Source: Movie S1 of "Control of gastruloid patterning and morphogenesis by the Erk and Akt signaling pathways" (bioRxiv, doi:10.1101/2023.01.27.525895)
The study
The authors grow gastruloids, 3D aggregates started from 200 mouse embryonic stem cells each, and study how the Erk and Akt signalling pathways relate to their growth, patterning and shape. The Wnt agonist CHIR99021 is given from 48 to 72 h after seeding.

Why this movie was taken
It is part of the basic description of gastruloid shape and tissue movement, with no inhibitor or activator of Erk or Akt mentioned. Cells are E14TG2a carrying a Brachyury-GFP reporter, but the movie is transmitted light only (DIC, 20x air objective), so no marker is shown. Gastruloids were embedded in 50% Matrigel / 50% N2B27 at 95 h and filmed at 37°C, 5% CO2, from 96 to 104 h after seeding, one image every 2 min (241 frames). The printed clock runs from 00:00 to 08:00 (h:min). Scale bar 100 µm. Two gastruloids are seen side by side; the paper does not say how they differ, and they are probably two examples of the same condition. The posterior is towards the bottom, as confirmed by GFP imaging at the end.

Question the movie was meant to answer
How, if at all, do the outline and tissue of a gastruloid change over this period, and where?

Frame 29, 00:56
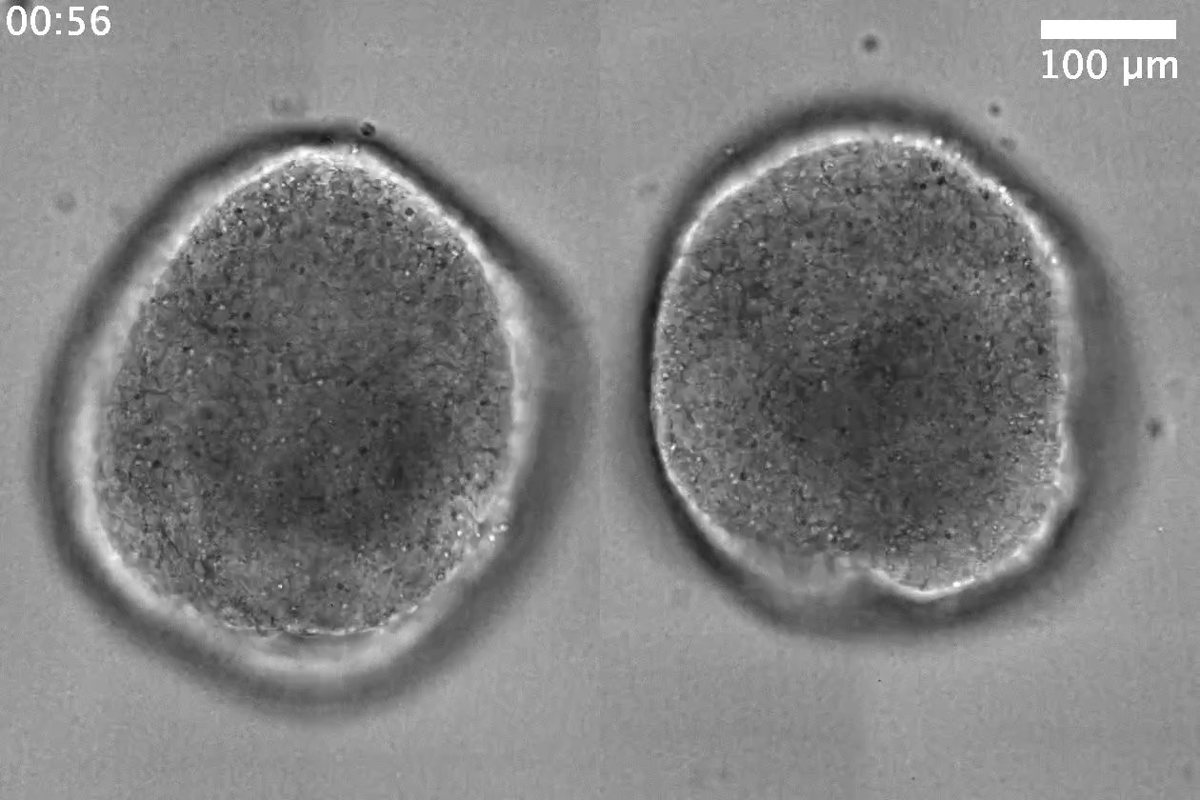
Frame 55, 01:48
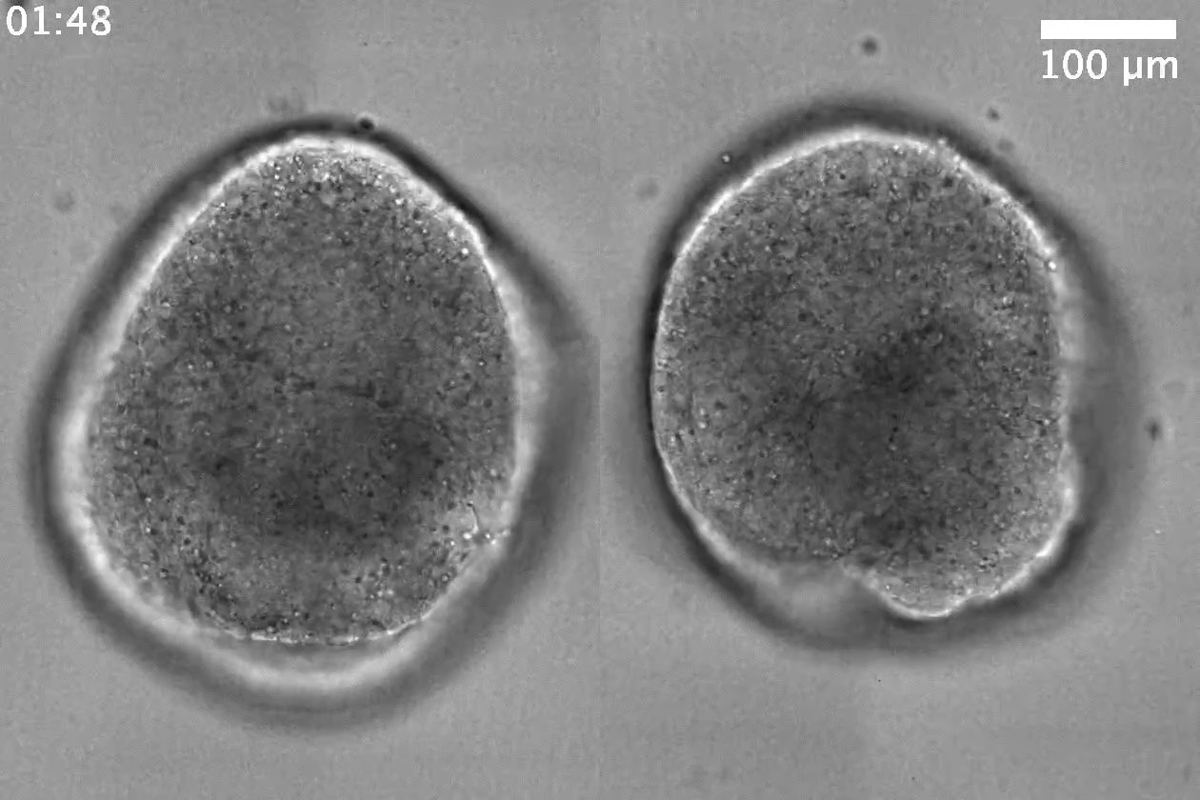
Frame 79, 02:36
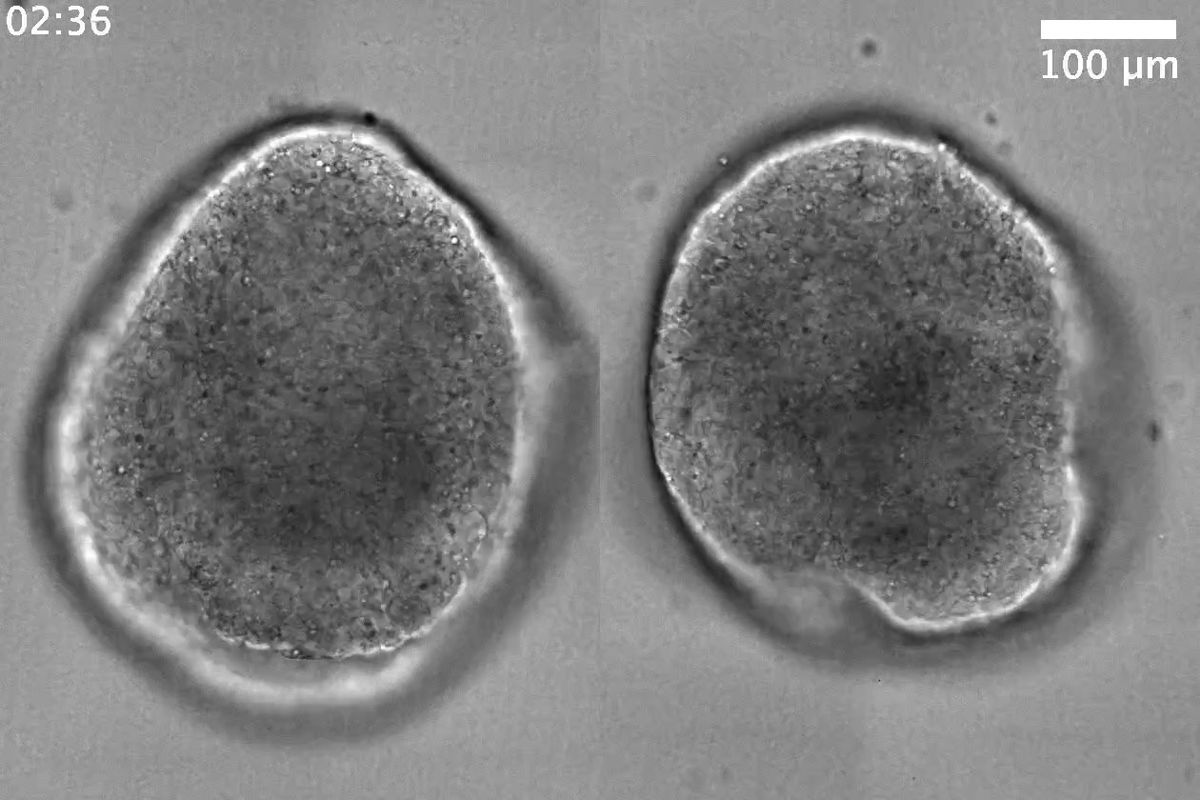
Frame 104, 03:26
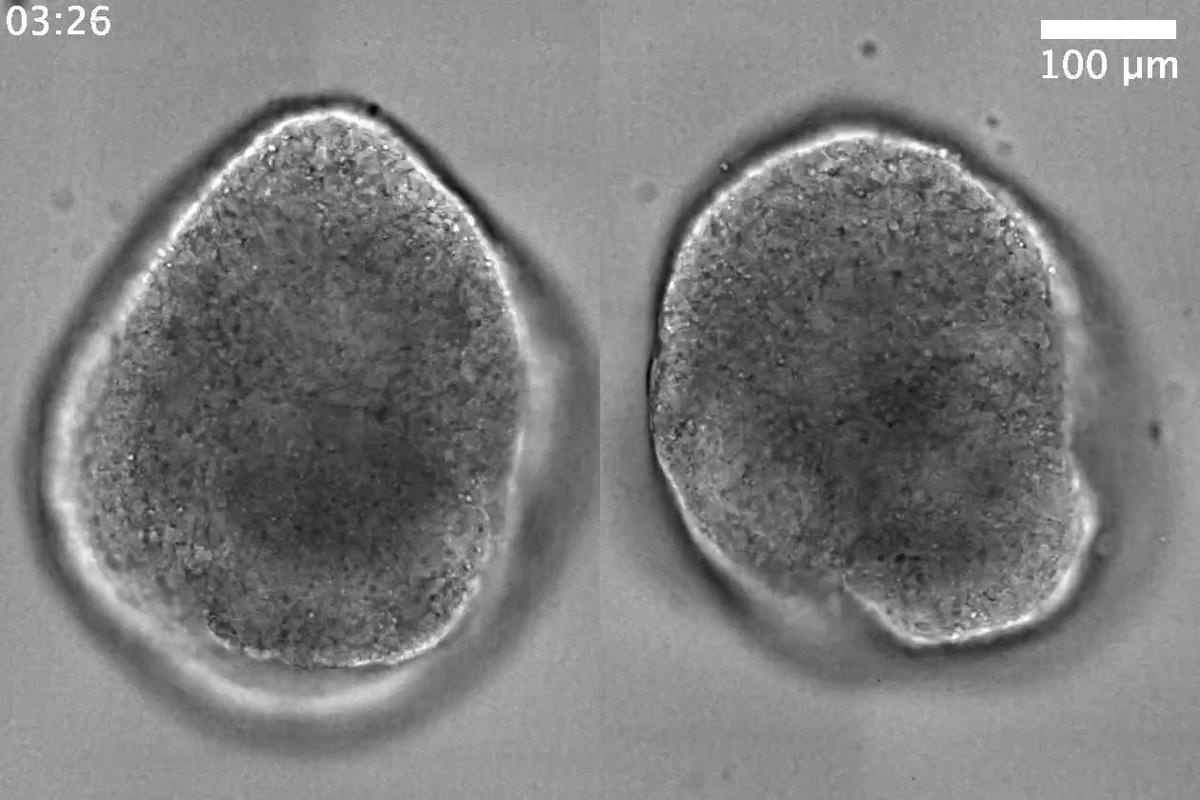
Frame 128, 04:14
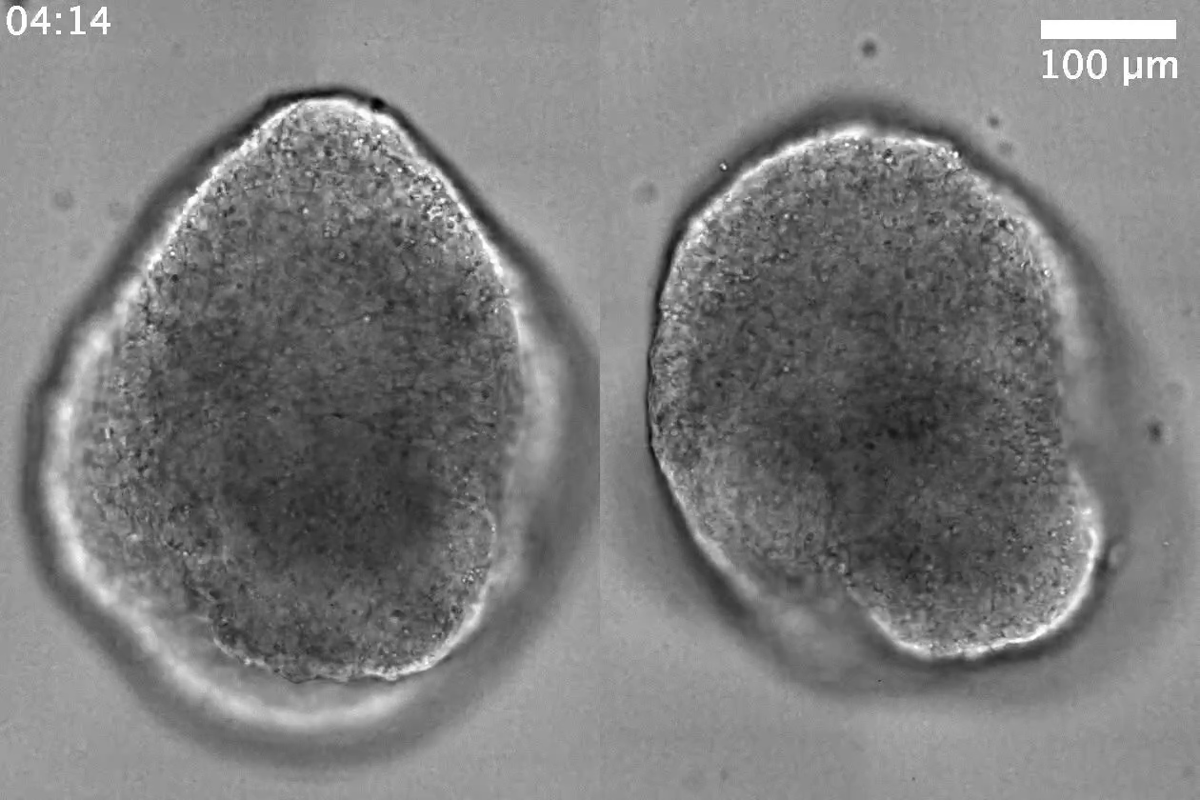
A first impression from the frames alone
The Brachyury-opposite (anterior) pole extends as much as the posterior pole. Frames: the rounded anterior end becomes a cone by about 03:26 and then a blunt, necked cap. Per the notes it gains about 100 µm, against about 90 µm posteriorly, and does not slow down. Anterior tissue moves outward together, away from a nearly still middle. Knowledge: gastruloid elongation is usually described as led by the Brachyury-positive posterior tip. Inference: anterior tissue may converge and extend by itself, be pushed by the return flow along the flanks, or escape where the gel resists least. An axis that elongates from both ends would need a second force source, or a passive route that turns posterior flow into anterior extension.

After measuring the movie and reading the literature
Embryo-like aggregate lengthens at both ends in gel
In 1 of 2 stem-cell aggregates held in gel, the front end pushed out about as far as the tail end over eight hours, a two-way flow that the source paper already measured in this same aggregate and whose cause this movie cannot settle.

The tests that would decide the cause cannot be run on this movie: there is no depth, no marker, no gel-free control and no other movie with the anterior pole in view. What can be checked is the motion.

In 1 of 2 gastruloids, the left, the axis does lengthen at both ends. The anterior edge advances 95-102 µm in 8 h and the posterior 85-92 µm. Tissue velocity rises outward from a nearly still middle. Debris beside it moved about 10 µm anteriorwards, so the two ends are equal within that error and neither can be called the larger. The right gastruloid does not do this: 9-12 µm anteriorly (perhaps 13-24 after debris correction) against 90-107 µm posteriorly.

In the left the anterior edge accelerates from about 9 to 15 µm/h while the posterior slows from about 16 to 8, so the sum stays at 23-25 µm/h. Measured as stretch, which no drift can alter, the anterior half slows from 8.6 to 4.5 %/h and the posterior half rises from 3.7 to 5.7. The observation 'does not slow down' is thus true of the edge, not of the tissue. The left anterior half shows no sideways narrowing in the image plane, and projected area rises about 42%. Against my reading, the right anterior half does narrow weakly, about 1 %/h in three of four windows, so active convergence is not excluded in general, and convergence in depth is unseen in both.

My best guess is ordinary elongation of a growing body whose resting point in the gel differs between individuals. Support is indirect: EdU at 102 h is about level along the axis, and another group found multipolar shapes after Matrigel embedding at 96 h. Growth alone explains neither the direction nor the cone. Fixed 102 h gastruloids in the paper have broad anterior ends, but these are a few examples. Return flow along the flank and tilting remain open; my test for tilt was uninformative. A second force source is neither needed nor ruled out.

The core result is already in the source paper. It states that posterior and anterior tissue 'flowed apart' at 10-15 µm/h, and Fig 3B maps this same gastruloid with fast anterior arrows. Outside it, PMC10866519 tracked cells at both poles moving outward about a still middle. What remains is descriptive: the net distances, the steady sum with a shifting split, and the difference between the two gastruloids.

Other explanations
(1) Autonomous convergent extension of the anterior (about 17%): for, axial stretch 5-9 %/h in the left, and weak in-plane convergence (-1 %/h in 3 of 4 windows) in the RIGHT anterior half; against, none in-plane in the left, which is the one with the cone. Convergence in depth untested. (2) Return flow pushing the anterior (about 15%): for, anteriorward arrows on the left flank (Fig 3B) and published tip-to-back recirculation (PMC9033300); against, anterior speeds up as the posterior slows, and the right has strong posterior flow with little anterior advance. (3) Tilt or roll of an already elongated body (about 10%): for, the anterior cone comes into sharper focus and posterior in-focus and halo outlines separate; against, coherent in-plane flow and kymograph streaks. My long-lag texture test was at background, so this is not excluded. (4) Drift alone (about 1%): cannot move the ends apart. (5) Posterior tissue at this pole (about 2%): the paper says only the posterior cap expressed BraGFP at the endpoint, but the image is not shown.

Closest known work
Nearest: the source preprint itself (opened): same gastruloid, same two-way flow, plotted. Nearest other paper: PMC10866519 (opened): tracking of a mosaic gastruloid over 91-96 h; cells near both poles move outward, middle hardly moves, read as convergent extension; differs in stage and method, positions are drift-corrected, no anterior cone described in the passages read. PMC12516319 (opened): Matrigel at 96 h gives multipolar shapes by 120 h, soft inert gel uniaxial ones; endpoint shapes, no early anterior flow in passages read. PMC9033300 (opened): flow to the tip with peripheral backward flow, Activin/FGF aggregates. PMC13752376 (opened): substrate changes number of posterior streams. PMC5702072 (opened): Brachyury-led elongation. Left as new: only the net distances, the steady sum with shifting split, and the 1-of-2 difference, which are descriptive details of one movie.

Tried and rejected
Drift as the cause (ends move apart; debris offset up to about 10 µm left and 4-13 µm right). My earlier statement that right-hand debris moved at most 6 µm was too narrow: another well-matched speck moved 13 µm. Anterior acceleration as rising local deformation (left anterior stretch falls). In-plane anterior convergence: rejected for the left only. Long-lag texture tracking for tilt: uninformative. Focus proxy in a check: badly thresholded, not used. Intermediate outlines leak on the flanks; only first and last used.

